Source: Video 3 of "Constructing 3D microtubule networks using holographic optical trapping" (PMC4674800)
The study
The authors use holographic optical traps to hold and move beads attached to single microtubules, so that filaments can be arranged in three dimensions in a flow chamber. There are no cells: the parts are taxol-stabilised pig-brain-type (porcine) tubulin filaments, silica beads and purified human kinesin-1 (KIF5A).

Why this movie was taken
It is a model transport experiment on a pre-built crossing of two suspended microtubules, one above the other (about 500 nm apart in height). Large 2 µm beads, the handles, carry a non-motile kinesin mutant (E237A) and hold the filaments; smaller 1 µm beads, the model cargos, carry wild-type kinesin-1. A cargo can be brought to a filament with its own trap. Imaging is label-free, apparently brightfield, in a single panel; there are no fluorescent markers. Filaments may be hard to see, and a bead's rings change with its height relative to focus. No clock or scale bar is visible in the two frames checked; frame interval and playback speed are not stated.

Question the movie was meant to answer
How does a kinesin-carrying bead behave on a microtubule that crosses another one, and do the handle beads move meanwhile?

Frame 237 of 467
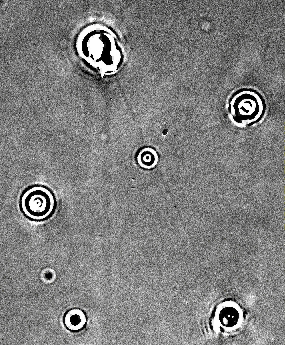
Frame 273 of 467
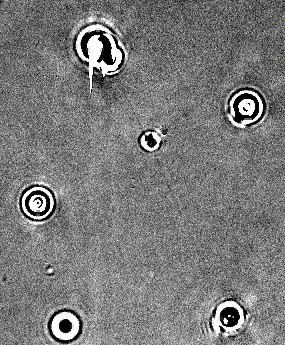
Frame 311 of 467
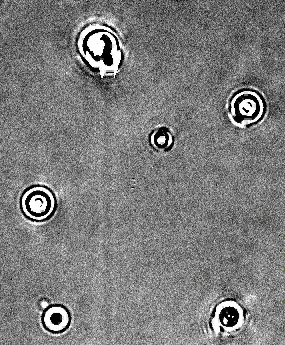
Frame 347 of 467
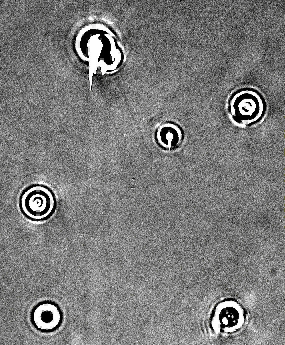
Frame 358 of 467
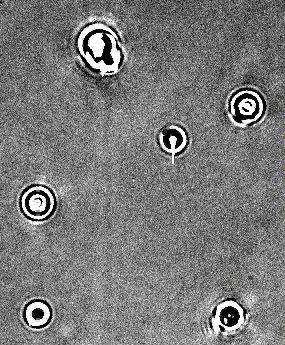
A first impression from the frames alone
Two-filament tug-of-war with lengthwise recoil of the second microtubule. Seen: the cargo moves about one bead diameter off its track toward the upper handle while still advancing. The second filament bows toward the right handle. The upper and lower handles shift toward the lower-handle end, opposite to the cargo's sideways motion, and everything returns within a few frames of frame 296. Established: kinesin pulling a bead along a filament pushes that filament the other way. Inference: motors on both tracks were engaged at once and those on the first track won. An outside trap should drag both filaments along with the bead, as seems to happen to the first filament at frames 5-16. Weak points: the handle shifts are only about a twentieth of the cargo's apparent diameter or less, the upper handle is noisy, and the trap state is unknown.

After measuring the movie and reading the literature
Bead pulls two crossed microtubules, then lets go
In the one crossing event filmed, a kinesin-coated bead moves up the second microtubule for about two seconds while that filament shifts backwards and bends sideways, then snaps back to its first track; the authors already describe this as a tug-of-war, but plot only one of the four anchor beads.

The first reader saw something real, in the single event available (1 of 1). Between frames 255 and 295 the cargo leaves its track at the crossing and moves about 20 px toward the upper handle, while still advancing along its first microtubule at a speed within its usual range. It then falls back within about five frames.

The second microtubule responds in two ways expected if motors pull on it. It shifts backward along its length: the upper and lower handles sit 1.05 and 0.54 px toward the lower end at the peak, and none of 37 other ten-frame windows shows a comparable sum. It also bends toward the right handle, by 6 px late in the event, against a largest null value of 2.5 px, and straightens afterwards. Both handles of the first filament are pulled toward the upper side.

Several measurements are weak or go against this. The lower handle's release alone is within noise, and parts of two handles give small signals. Lengthwise recoil of the first filament was not detected, and the upper handle's sideways shift has the wrong sign.

No control lacking ATP or active motors exists, and the trap state is not recorded, so the motor cause is inferred. One test can be run. If a trap moved the bead, the four handles should show a net pull. Along the second filament they do not: about +1.7 and -1.6 px cancel to +0.14, or +0.33 when stiffness is weighted, within noise. The known trap placement at the start gives -2.8 px net along the first track. A weak trap, below about 1 pN, remains possible.

The best explanation, at about 93%, is that kinesins on one bead engaged both filaments and the team on the second let go. With the paper's calibration the mutual force is about 1.6-1.7 pN (inferred).

The source paper already says this. Its text, Fig. 4 and Supplementary Fig. 6 call the event a tug of war, mark both plus ends, describe the snap back and give 1.4 pN from the right handle. It does not plot the other handles, the backward shift or the bow. Pushing a filament backward is the principle of dumbbell assays, and tug-of-war at crossings has been modelled for myosin V. The other two movies contain no transport. What is left is a small extension of a published event, plus a lead that perpendicular teams may hardly slow each other.

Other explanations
1. Outside trap steering the cargo (4%). For: a trap placed this cargo at the start; a weak trap (below about 1 px) is not excluded. Against: pulls on the two filaments cancel along filament 2; filament 2 moves opposite to the cargo, whereas a dragged bead would carry it along; the run ends in a snap back.
2. Passive snagging of the bead on filament 2 without stepping (2%). For: it would explain the bow toward the right handle. Against: it does not explain about 20 px of steady travel up filament 2 while that filament is pushed backward.
3. Drift, focus or tracking artefact (under 1%). For: streaks below the upper handle are commoner during the event (49% vs 16% of frames), and parts of two handles give weak signals. Against: handles move in different directions and release together; 0 of 37 null windows match; the filament line itself bends.
4. Filament-filament contact or cross-bridge (1%). Against: recoil is opposite to bead travel and ends when the bead snaps back.
5. Optical overlap of cargo rings with handles (under 1%). Against: the lower handle is over 180 px away.

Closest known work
Nearest: PMC4674800 (opened), the source itself. Same event, same explanation, force from one handle. Left as new: backward shift and bow of the second filament, and a four-handle balance, in 1 event.
PMC3573032 (opened, passages): simulated tug-of-war at crossed filaments versus separation; actin and myosin V, no measured filament reaction.
PMC5461480 (opened, passages): myosin Va liposomes at suspended 3D actin crossings; tug-of-war modelled, supported by liposome deformation, not handle force.
PMC9926277 (opened, passages): three-bead assay in which a kinesin on a fixed bead moves a trapped microtubule dumbbell; same recoil principle, one filament.
PMC6904222 (search entry only): kinesin-1 teams in asymmetric tug-of-war on one filament.
Eight searches found no later open paper by this group on crossings; one may exist outside this index.

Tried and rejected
Lengthwise recoil of filament 1: left plus right axial sum -0.30 px at the peak, -0.50 just before; not detected. Rightward shift of filament 2's handles: upper -0.59 (null SD 0.28), lower +0.16; not supported. Streak artefact: rejected by streak-free frames. Unequal trap stiffness: jitter weighting leaves the net along filament 2 within null (+0.33, SD 0.43). Frame-by-frame correlation of the two pulls, -0.58 against +0.15 to +0.54 in seven other windows: sign flips, but ramps inflate it. Filament 1's bow: not visible in averages. Speed-up along track 1: no, 0.286 is within the null range.

